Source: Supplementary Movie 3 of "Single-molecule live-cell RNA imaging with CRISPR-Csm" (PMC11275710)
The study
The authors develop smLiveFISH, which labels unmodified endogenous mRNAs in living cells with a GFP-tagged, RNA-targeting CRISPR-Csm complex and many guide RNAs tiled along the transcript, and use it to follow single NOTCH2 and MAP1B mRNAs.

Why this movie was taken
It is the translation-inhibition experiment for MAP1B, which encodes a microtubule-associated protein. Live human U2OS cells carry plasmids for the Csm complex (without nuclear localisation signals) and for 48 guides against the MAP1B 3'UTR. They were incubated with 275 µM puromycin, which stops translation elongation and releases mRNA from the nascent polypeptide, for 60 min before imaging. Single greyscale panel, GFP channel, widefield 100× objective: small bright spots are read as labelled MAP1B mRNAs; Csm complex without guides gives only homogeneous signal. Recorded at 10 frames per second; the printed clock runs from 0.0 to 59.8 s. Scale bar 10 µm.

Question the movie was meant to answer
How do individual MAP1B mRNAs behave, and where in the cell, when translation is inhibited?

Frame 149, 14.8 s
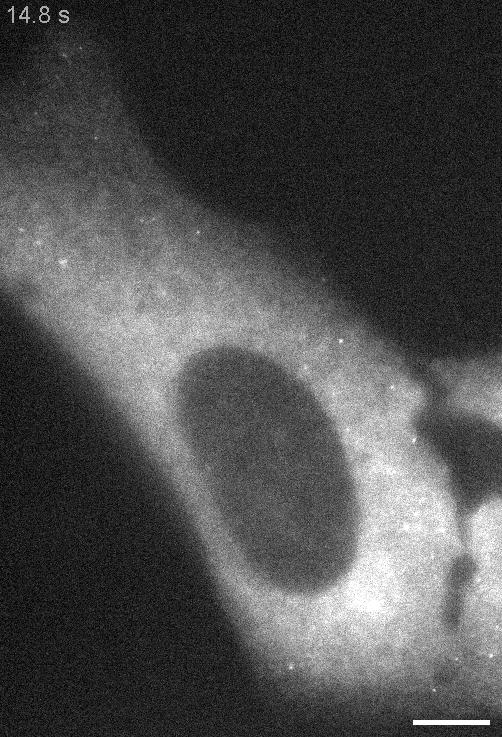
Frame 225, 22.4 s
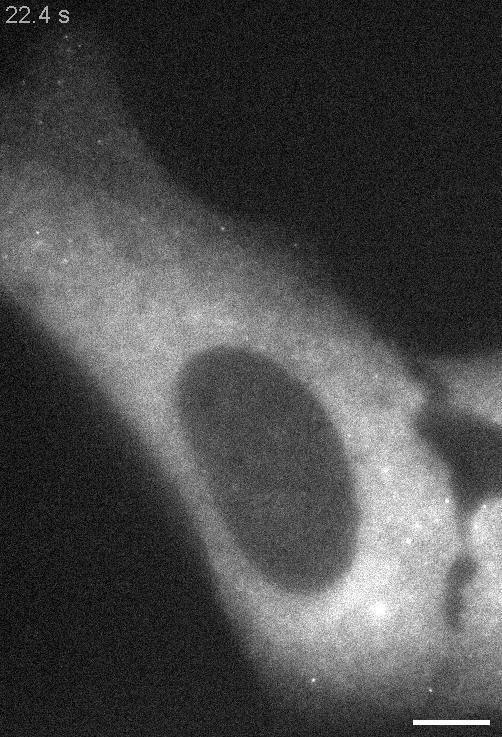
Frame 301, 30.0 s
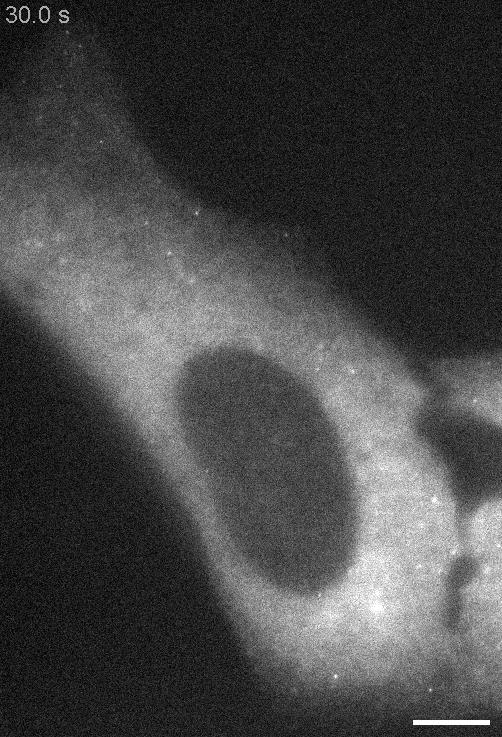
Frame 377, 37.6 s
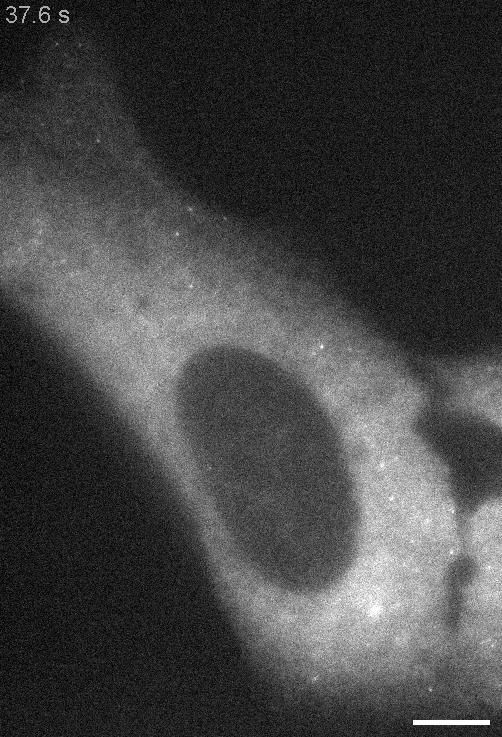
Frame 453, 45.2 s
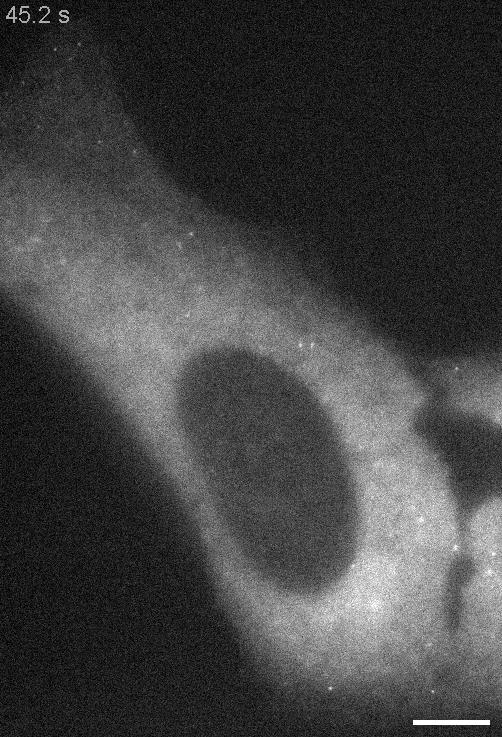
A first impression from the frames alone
One MAP1B mRNA pauses, retreats along its own path, then runs about 34 µm outward after an hour in puromycin. Seen, from tracking in the earlier notes: one continuously traceable spot sets off at about 11 s, pauses, retreats about 4-5 µm at 27.5-30.6 s, then covers about 34 µm along the curved margin from 32.3 s. Established: persistent straight travel at 1-2 µm/s with pauses and reversals is typical of motors on microtubules and is not expected of diffusion. Inference: if puromycin worked fully, neither the nascent MAP1B chain nor polysomes are needed for transport. The mRNA may have its own motor adaptor, or may ride on an endosome, lysosome or ER tubule; stop-and-go motion with a reversal suits either.

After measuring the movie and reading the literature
MRNA backtracks, then runs outward despite puromycin
In one cell treated for an hour with a drug that stops protein synthesis, one glowing spot read as a MAP1B messenger RNA travels along the cell margin, backs up 4.5 µm along its own path, waits, and then runs about 37 µm towards the tip, which is the motor-like transport the authors already report.

One fluorescent spot, read as a MAP1B mRNA, makes a long stop-and-go journey along the margin of one U2OS cell after an hour in puromycin. No microtubule, motor, organelle or translation signal was recorded, so what carries it, and whether translation had stopped in this cell, cannot be tested here.

What is seen is clear. The spot can be followed from 4 to 56 s without a gap, and a kymograph along its path is one unbroken line. It jiggles until 11 s, moves out 7.5 µm, pauses, moves 9.4 µm, pauses, then goes back 4.5 µm between 27.8 and 30.6 s. After 1.6 s it covers 36.9 µm (34.3 µm net) at about 2 µm/s, pauses, reaches the tip and stays. The mean-squared-displacement exponent is 0.99 before departure and 1.8-2.0 in runs. The retreat overlies both the earlier and later paths within 0.14 µm, as expected on one filament. The first reader's description is right.

Motor transport on a microtubule, with a short reversal, is the best explanation, by inference. Direct motor binding and riding on an organelle cannot be told apart.

Several measurements limit the claim. The reversal under puromycin is one spot in one of two MAP1B movies; the second gave no convincing directed run. Run-bearing tracks were rarer in the puromycin movies (4 of 296, from two spots, and 1 of 56, rejected) than in the untreated one (4 of 42), though cells and spot densities differ. The spot dims by about a third after setting off, without visible splitting. Its retreat stops at a bend, but only 2 of 5 pauses do, and the faster renewed run covers the same stretch, so I do not keep the idea of a track junction.

In the untreated movie a spot also travels inward and then outward, though it merges briefly with a stationary spot. The NOTCH2 panels show no such runs.

The finding is not new. The source paper states that directional MAP1B transport persists in puromycin, citing this movie, and draws this run in Fig. 4b, with a kymograph of its last stretch in Fig. 4c. It reports pauses and backward-then-forward movement in untreated cells, and the published version agrees. Long microtubule- and KIF1C-dependent mRNA runs and direction switching of dendritic mRNA granules were known. What remains is one undescribed reversal in a treated cell. Two-colour imaging of microtubules and LAMP1 in several treated cells, with a translation reporter, would be the test.

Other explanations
1. Riding on a lysosome, endosome or ER tubule (a sub-case of motor transport), about 30%, untested. For: stop-go bidirectional motion; RNA granules ride lysosomes (PMC6890474, abstract only). Against: nothing decisive.
2. Joined tracks of different spots: under 2%. Against: unbroken kymograph, no missed frames, passing spot resolved. For: the global linker split the line after 44.2 s.
3. Diffusion, flow or drift: under 1%. Against: nearby spots stay local, drift 0.05 px or less.
4. Not MAP1B mRNA (vesicle, Csm aggregate): about 8%. Against: the Csm-only control image has no similar obvious cytoplasmic puncta; strong smFISH colocalisation reported in fixed cells. For: not testable for this spot.
5. More than one mRNA, or a particle that lost material: about 15%. For: dimming after departure. Against: no split seen, width constant, intensity (about 600 in the runs) below the median of other detected spots (754).
6. Still translating because arrest was incomplete: about 10%, untested.
7. Actin/myosin transport: about 5%. Against: 2 µm/s over 37 µm is fast and long for myosin (established knowledge).

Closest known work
NEAREST, opened: PMC11275710 (source) and PMC12700784 (published version, passages read). Same movie, run and conclusion. What is left as new: a reversal in a puromycin-treated cell (n = 1); the paper describes backward movement only for untreated cells.
PMC8594469 (passages read; KIF1C): single 3'UTR-reporter mRNAs make long, linear, nocodazole-sensitive runs to protrusions (average 22 µm at 2.6 µm/s with KIF1C); its discussion cites bidirectional KIF1C motility via Hook3 and dynein. Differs: MS2 reporters in NIH/3T3, not MAP1B; no puromycin passage about transport was returned.
PMC6639396 (passages read; Rgs4): dendritic mRNA granules interrupt, restart and switch direction. Differs: neurons; no puromycin passage was returned.
PMC7921559 (passages read): contrast case, centrosomal mRNA localisation nearly abolished by puromycin.
PMC6890474 (abstract only): RNA granules hitchhike on lysosomes.

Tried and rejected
Global Viterbi tracker locked onto the printed clock. First event detector counted scale-bar noise and loose links; rerun masked and stricter. It recovers the known run, so its zero in NOTCH2 carries some weight, but higher spot density breaks tracks there.
Run in this revision:
- Junction idea tested over the whole path: weakened.
- Second puromycin movie candidate: SNR 3-7, wandering; rejected.
- Untreated-movie retracing: my local tracker jumped onto a stationary spot at about (359,64), so its 0.22 µm figure is discarded. Frames by eye show the spot moving in, out, in, then out after 17.2 s, but it merges with the stationary spot at about 10.8 s, so identity across that merger is ambiguous.
- Splitting at departure: no second spot found.
Movies 2 and 4 were decoded at every second frame.

